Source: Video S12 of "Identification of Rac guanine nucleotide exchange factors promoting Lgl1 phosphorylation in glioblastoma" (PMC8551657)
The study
The authors use CRISPR/Cas9 to knock out PREX1, a Rac guanine nucleotide exchange factor, in patient-derived glioblastoma cells grown on laminin in neural stem cell medium. They examine Lgl1 phosphorylation, cell shape, motility and differentiation state.

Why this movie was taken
It is the plus-doxycycline half of a pair (the other is without doxycycline). The cells are a PREX1-knockout clone from a second patient's culture, PriGO9A, carrying a lentiviral doxycycline-inducible PREX1 construct (described as the Flag-tagged DHPH domain). The caption says clone 4, but the text and figure legend say clone 18 for PriGO9A; this is unresolved. Single-panel, grey-scale phase contrast, 10x objective, 37 °C; no fluorescent marker. Methods state 10-min intervals for 90 min total, but the file has about 28 distinct frames, so the true duration is uncertain. No clock or scale bar is printed.

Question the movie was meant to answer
How do PREX1-knockout cells look and move over time when PREX1 expression is induced, for comparison with uninduced cells?

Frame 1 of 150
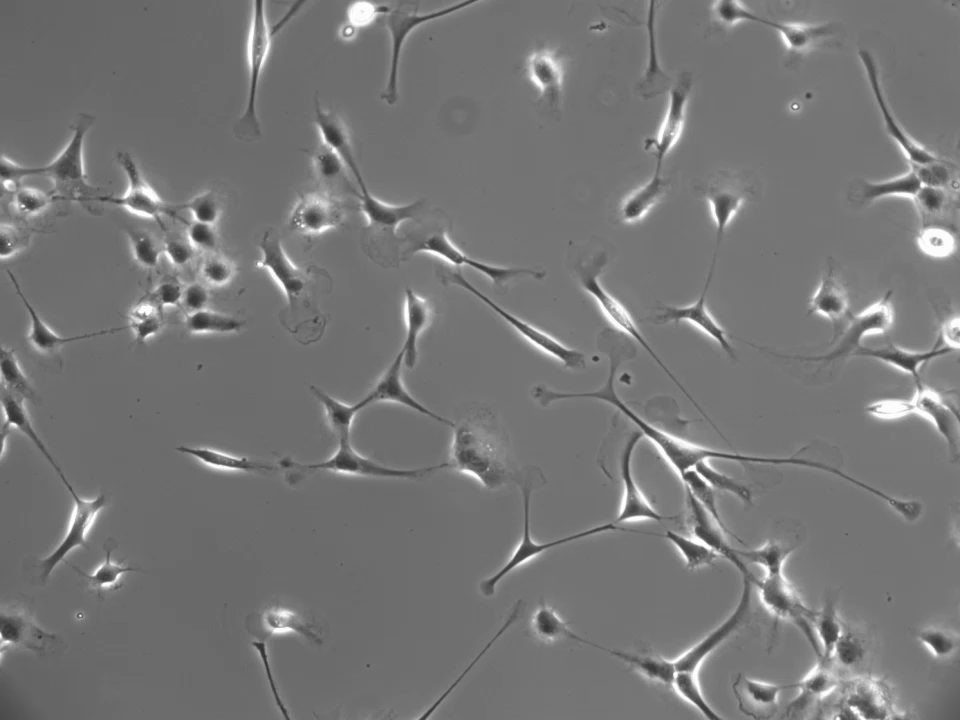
These are patient-derived glioblastoma cells that keep a neural stem-like character and crawl on laminin, which they grip through integrins. In such cells, PI3K signalling produces PIP3 which, together with Gβγ, activates PREX1. PREX1 loads Rac with GTP, and Rac drives Arp2/3-dependent branched actin that pushes out lamellipodia. Earlier work found that depleting PREX1 slows cells from this same patient culture and, in related cells, lowers the activating phosphorylation of the atypical PKC PKCι (PMC5352422). PTEN loss leaves the polarity protein Lgl1 phosphorylated and inactive in glioblastoma (PMC4294391), with aPKC as the proposed link (PMC5763105), so a route from PREX1 to Lgl1 is plausible and is what this study examines. Here endogenous PREX1 is knocked out and doxycycline induces its catalytic DHPH module. Without the regulatory domains, this fragment is probably less dependent on upstream signals. The movie asks whether restoring it changes cell shape and movement, which can only be judged against the uninduced pair.

The population starts out sparse and mixed in shape. Many cells are bipolar or tripolar, with slender processes several cell-body lengths long, some reaching neighbours. Several also spread thin, fan-like lamellae, faint in phase contrast, at process tips or along their flanks, and one mid-field cell has a broad, ruffled-edged sheet, consistent with active Rac. Other cells sit in compact clusters, and a few are rounded and bright, either dividing or poorly attached. Long processes and lamellae therefore coexist, but one frame cannot show which protrusions are advancing or how much PREX1 each cell expresses.

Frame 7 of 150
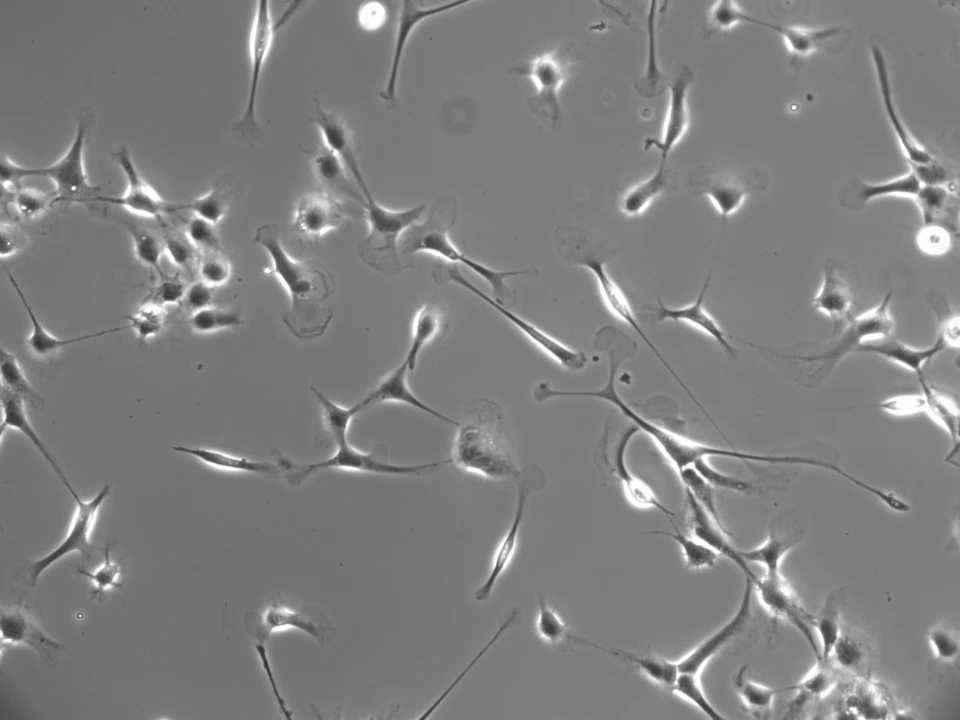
The cells are remodelling their protrusions faster than they move their bodies: lamellae spread at some ends while processes let go at others. This is what local Rac–Arp2/3 actin assembly at one edge and adhesion release elsewhere would produce. The large branched cell broadens the lamella at its upward process into a rounded fan, while the bulb at the end of its longest process narrows.

Above it, a cell widens its front on both sides as the trailing process that linked it to a tripolar neighbour thins almost to nothing, leaving a short spike on the neighbour. Near the centre, a three-armed cell loses its long side process and becomes a bright, bipolar spindle; the curved cell it reached toward pulls its body into a compact, bright shape. The lost contact, probably with RhoA–myosin II contraction, could explain both changes. Most somata barely shift, so net migration is still modest, and none of this can yet be credited to PREX1.

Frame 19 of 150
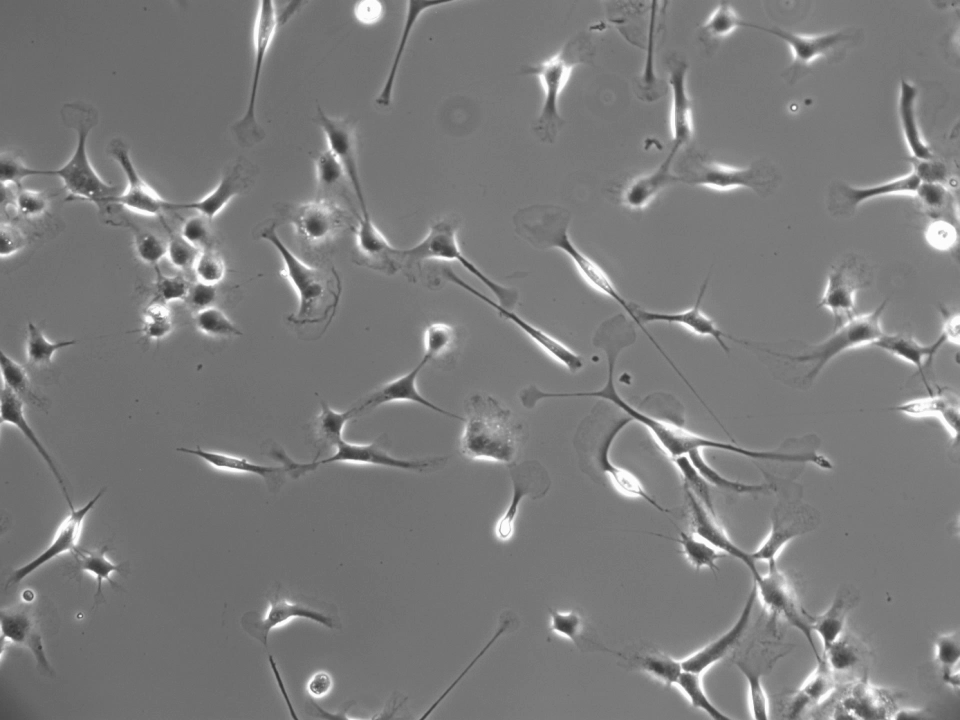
Some cells now turn protrusion into net movement, through a front-first, rear-later cycle. The spindle cell below the ruffled mid-field cell widens its leading lamella first; only then does its tail let go, and its body rounds up close behind the fan. Rac–Arp2/3 actin probably builds the front, while RhoA–myosin II contraction and integrin release free the rear.

The two steps are not always coupled. The cell above the large branched cell advances its fan and body while its hair-thin tail stays anchored, so it stretches. The branched cell draws in its longest process, yet sheet-like lamella spreads near the shortened tip. The cell that was tethered to the tripolar neighbour has lost that link and reoriented into a bipolar shape across its former axis, suggesting that tail release permits repolarisation. Elsewhere, a two-process cell near the cluster pulls in both arms without forming a fan, so behaviour remains heterogeneous, perhaps reflecting uneven PREX1 induction.

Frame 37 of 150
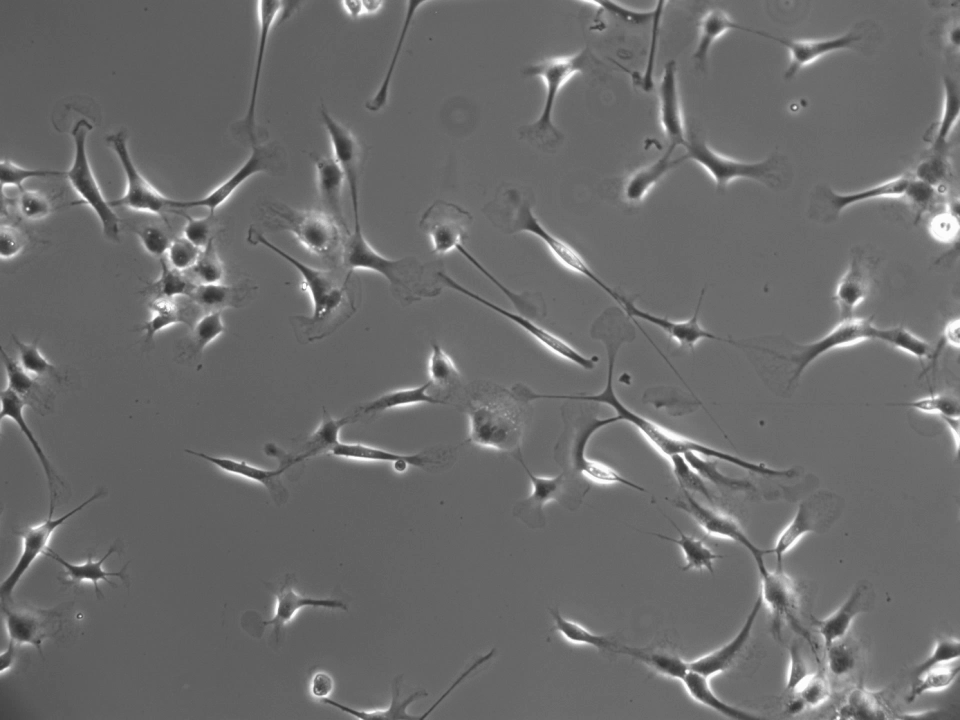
Cells now complete body translocation and repolarise, so movement is more than protrusion alone. The spindle cell below the ruffled mid-field cell first pulls its rounded body into its fan, probably by myosin II contraction. It then flattens and opens a new lamella facing away from that cell, while a thin strand still joins them. This resembles contact inhibition of locomotion, in which contact lowers Rac activity locally and frees it elsewhere, though chance repolarisation is possible.

A similar separation occurs between two joined cells above: one raises a ruffled lamella away from its partner, their bridge then parts, and the partner spreads a wide fan into the vacated space. The first cell's long rear process stays attached. The ruffled cell itself spreads further and meets the branched cell's side-process tip.

The stretched cell's fan shrinks while its tail stays anchored, so its advance is limited. Beside the branched cell's flank a thin sheet comes clear of that cell, still joined by a hair-thin, beaded thread to a distant cell, its likely owner.

A spherical cell at the upper edge divides: a dark bar resembling a metaphase plate crosses it, a furrow follows, and two cells result. True mitotic rounding can therefore be recognised here.

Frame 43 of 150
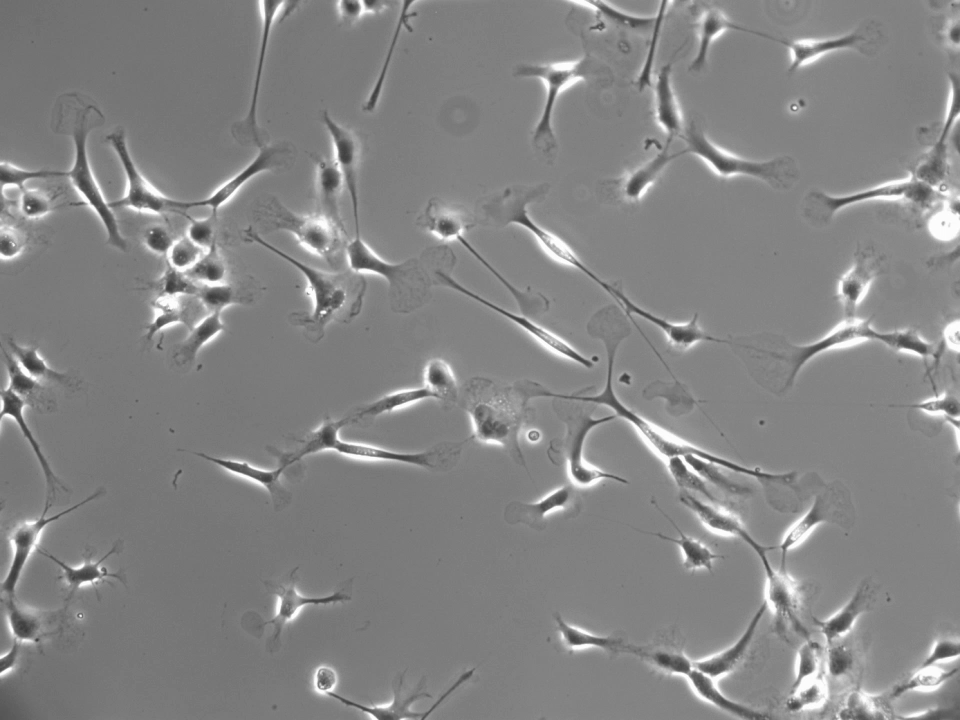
The cells repeat the protrude-then-release cycle, and the releases now complete contacts' separation. The spindle cell below the ruffled cell loses its connecting strand, then lies as a compact bipolar cell behind its outward lamella. This strengthens the case for contact-driven repolarisation, though it remains one example. The curved cell beside the large branched cell shortens its tail as its bright soma slides into the bend and flattens, probably drawn in by myosin II.

Lamellae are gained and lost independently. The stretched cell's fan widens again although its tail still holds, so its earlier shrinkage was a fluctuation. The partner left by the broken bridge enlarges its fan, while the cell it separated from shrinks its own.

The thin sheet near the branched cell reshapes into a crescent, far from any soma. Its beaded thread still runs straight to the distant cell, suggesting that local actin machinery can work remotely at the end of a very long process. The stretched cell's tail now crosses the sheet but runs on well beyond it. The two daughters of the divided cell dim and start to spread.

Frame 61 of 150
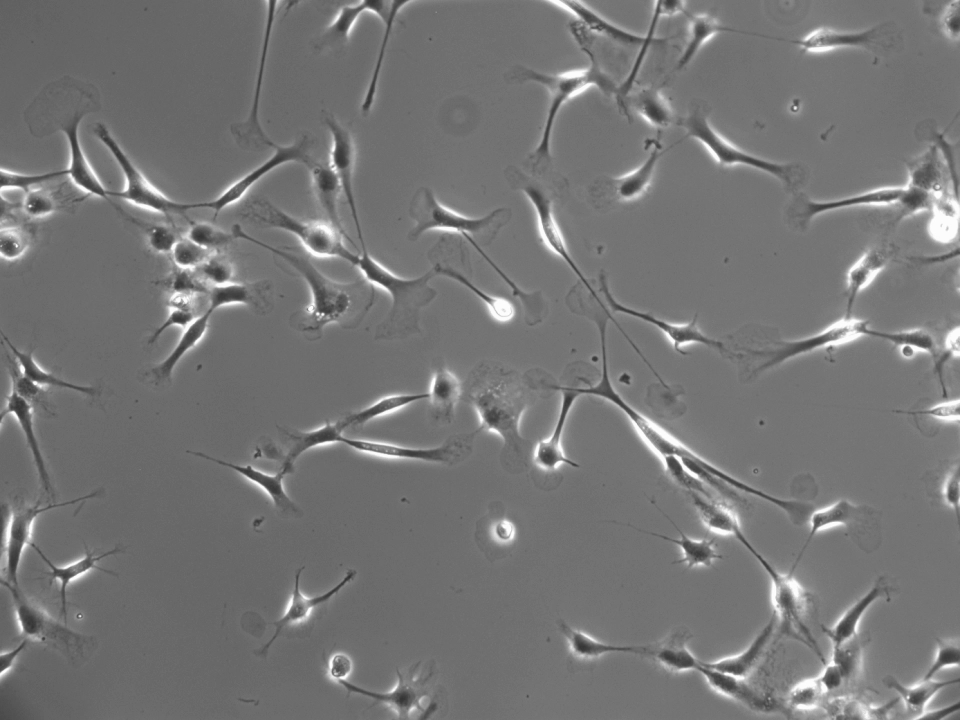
Several cells now release their rears and contract, so stored extension turns into body displacement. The stretched cell's long-anchored tail finally shortens as its body moves forward, although its leading fan shrinks. Rear detachment therefore probably limited its advance.

The beaded thread to the crescent-shaped sheet fades and comes away, leaving only a stub that withdraws toward the distant cell. The sheet stays behind and rounds up, so it has probably been cut off from its owner. The stretched cell's tail now ends over it, but that tail ran well clear of the sheet earlier and is unlikely to be its source. A smaller patch of lamella at the branched cell's far tip is likewise left standing alone as the sheet beside it withdraws.

Nearby, a slender spindle cell first draws in its tail, then pulls its soma into a bright ball behind its remaining front process. Myosin II contraction is the likely driver, though early mitotic rounding is possible. The compact cell below the ruffled cell likewise narrows, then rounds up within the area its fan had occupied.

The cell freed earlier by bridge rupture opens lamellae at two opposite ends while keeping its rear process, suggesting competing Rac-driven fronts. These rearrangements remain asynchronous, and without the uninduced pair cannot be assigned to PREX1.

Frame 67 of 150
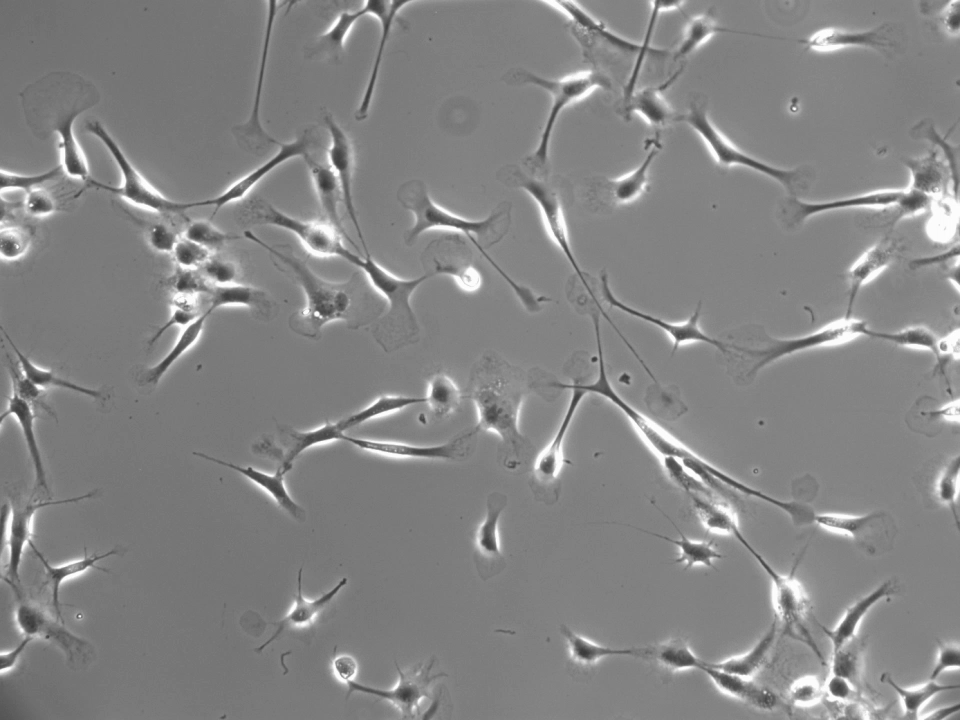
Contraction here looks like one step of the crawling cycle, since rounded cells now move or respread without dividing. The slender spindle cell's bright soma slides along its shortening front process to the base of its fan, which broadens. This fits actomyosin pulling the soma toward a gripped lamella and makes the earlier suggestion of mitotic rounding less likely. The compact cell below the ruffled cell, nearly spherical before, flattens into a spindle with thin lamellae at both ends. Rac–Arp2/3 actin probably rebuilds its protrusions once contraction relaxes, leaving its next direction undecided.

Elsewhere rears let go while fronts survive. The fan-bearing cell at the upper left loses its long tail and its body gathers behind an intact fan. A cell beyond the branched cell's far end drops its side process and straightens behind its own. Conversely, the cell freed by the bridge rupture, now arched above the slender spindle, collapses the lamella on its long process to a stub but keeps its other two fans, so Rac activity is probably regulated locally.

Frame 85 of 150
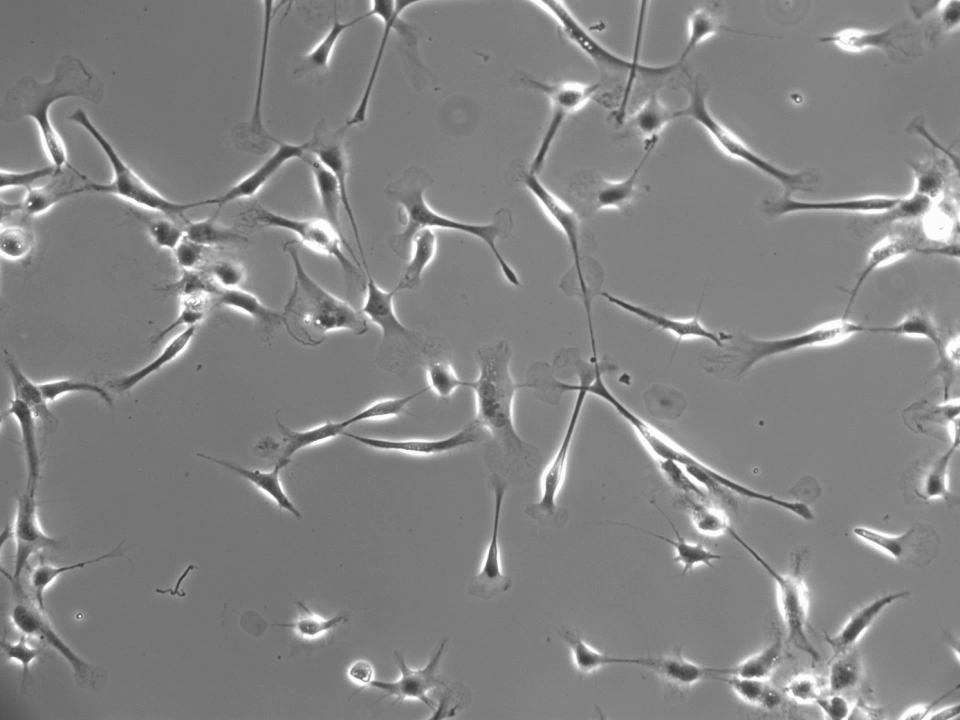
Cells that had contracted now respread and choose a direction. The compact cell below the ruffled cell resolves its two competing fronts: it keeps the fan facing away, moves its soma toward it and draws the other end into a thin tail. The ruffled cell meanwhile narrows and extends a lamella toward that tail, so contact may have biased the choice, although the fan was already there. The slender cell's bright ball flattens and elongates to lie against a fan of the arched cell, the one freed by bridge rupture, so here polarity does not lead away from a neighbour. The arched cell shortens its long arm.

A fan-bearing cell at the branched cell's far end pulls free as a compact crawler, leaving the branched cell with a blunt tip and the small lamellar disc standing beside it.

The stretched cell's tail withdraws from over the isolated sheet, yet the sheet persists and smooths into a rounded disc with a darker centre. It now has no visible thread to any cell. This favours a detached cytoplasmic fragment whose actin machinery still remodels, as in keratocyte fragments, though an unseen thread remains possible.

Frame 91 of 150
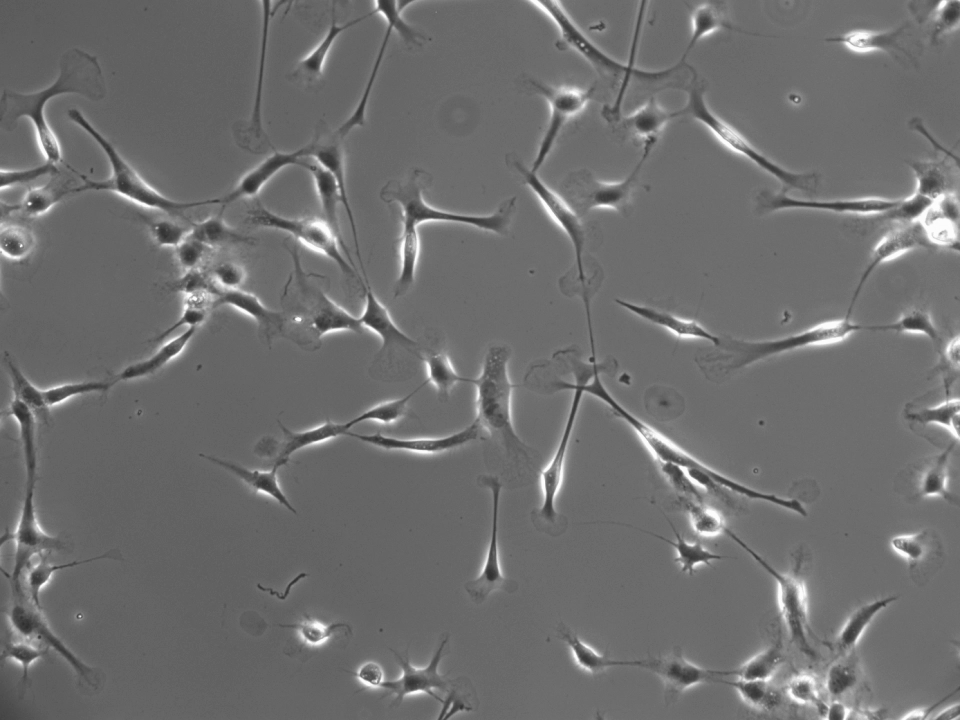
Retraction dominates this interval: several cells withdraw weak fronts or rears, while a few retain a working lamella. The compact crawler that left the branched cell draws in its tail and gathers its soma close behind its surviving, smaller fan. The rear gains far more ground than the front, as expected if myosin II contraction and integrin release are closing a cycle that Rac-driven protrusion opened.

The arched cell pulls in the remainder of its long arm, its end fan shrinking to a ragged edge, while the slender cell straightens beneath its other lamella. Near the cluster, a triangular cell thins its upper arm and gathers its soma toward its neighbour. Its broad sheet does not collapse but spreads where the arm had been, with dark folds that look like ruffling edges.

The tripolar cell that once had a tether, now a spindle, withdraws its free tip from the branched cell's upper lamella, while its other end stays on a fan it has long touched. That fan persists, so contact does not suppress protrusion here. Hair-fine spikes still project from the spindle's sides, so some attachments outlast the tip's retraction. The isolated sheet also persists, still without a visible connection.

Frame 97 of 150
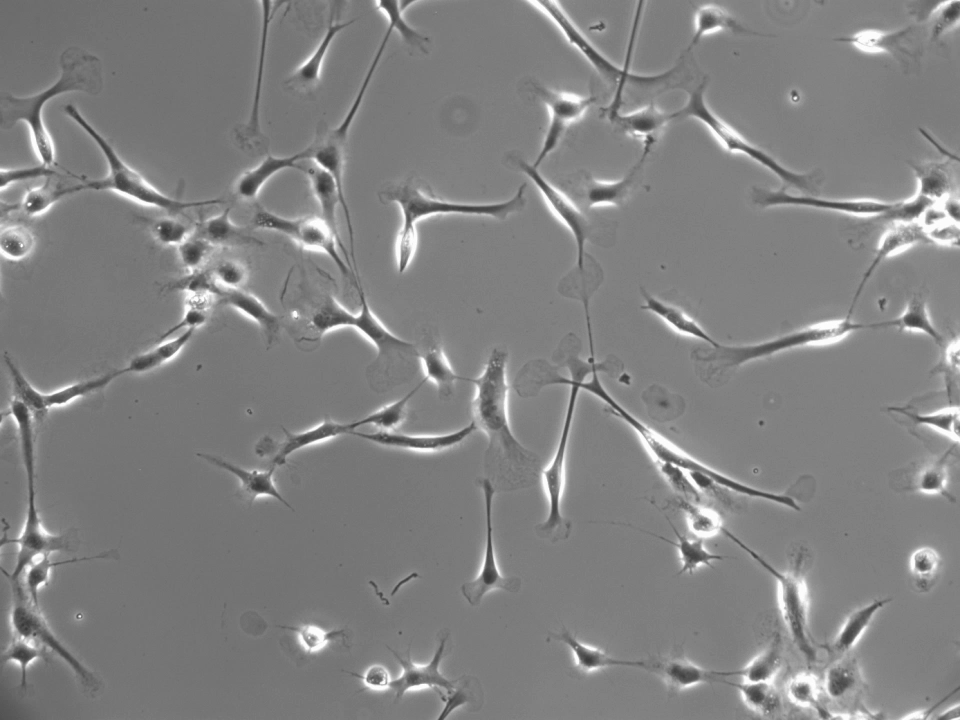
The balance between protrusion and contraction keeps shifting cell by cell. The compact crawler that left the branched cell loses its remaining fan as its soma moves into the fan's former footprint and rounds into a bright ball. Cortical myosin II contraction with weakening adhesion probably does this. Earlier rounded cells respread, so another contractile pause is plausible, but mitotic entry cannot be excluded.

The ruffled cell does the opposite: its upper end narrows while the ragged lower lamella becomes a broad, smooth fan, suggesting Rac–Arp2/3 activity is concentrating at one front. That fan reaches the tail of the compact cell below without collapsing, so contact again fails to stop protrusion.

The former tripolar cell shortens its free end to two small spikes while its other tip stays at the neighbour's fan. Its soma hardly moves, so this retraction yields no clear translocation. The isolated sheet becomes more lobed, showing that its edge still remodels.

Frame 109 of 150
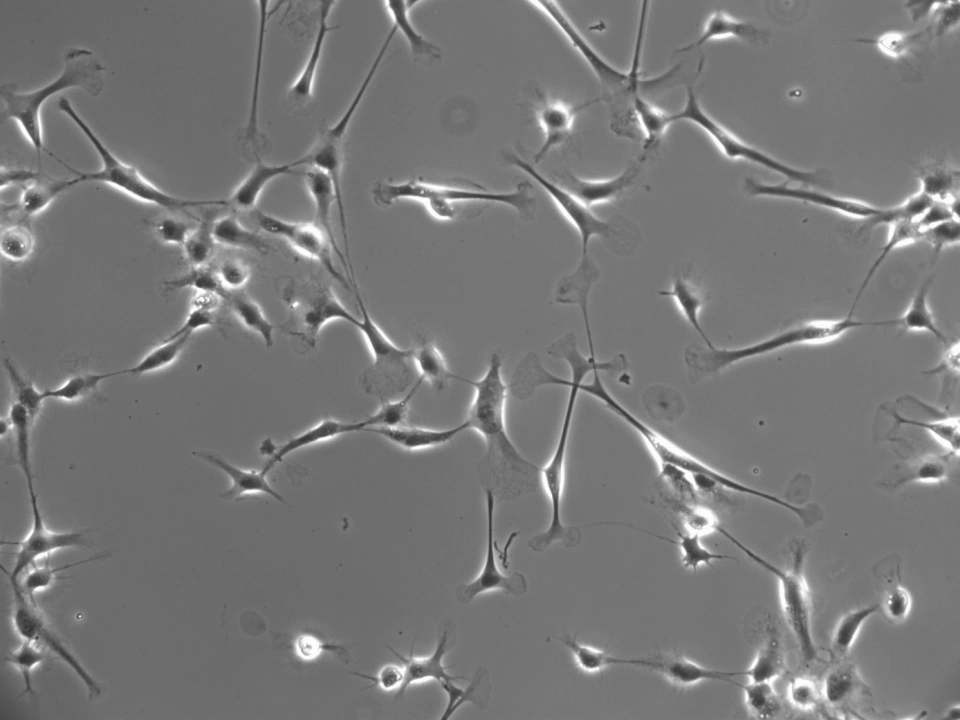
The contracted cells respread and move rather than divide, adding evidence that rounding here is part of crawling. The crawler that left the branched cell, a bright ball before, first opens a thin lamella on one side and moves its soma into it, reaching the tip of a cell near the lower-right cluster. A new thin sheet then appears on its opposite side, where none stood before, so a second front is probably opening away from that contact. The mitotic-entry alternative now looks unlikely.

The slender cell beside the arched cell pulls up into a very bright ball against the arched cell's flank, then flattens further along it, probably through myosin II contraction and renewed Rac–Arp2/3 protrusion. Thin lamella now shows on both flanks of the arched cell, so the slender cell may be spreading under or over it. Contact clearly does not force these cells apart.

The arched cell's once-blunt long arm rebuilds a small fan. The compact cell's fan divides into two lobes pulling sideways and its soma barely advances, as opposed fronts would predict. Further up, a bipolar cell rounds among radial spikes as its tail shortens away from its neighbour; whether it will respread or divide is still open.

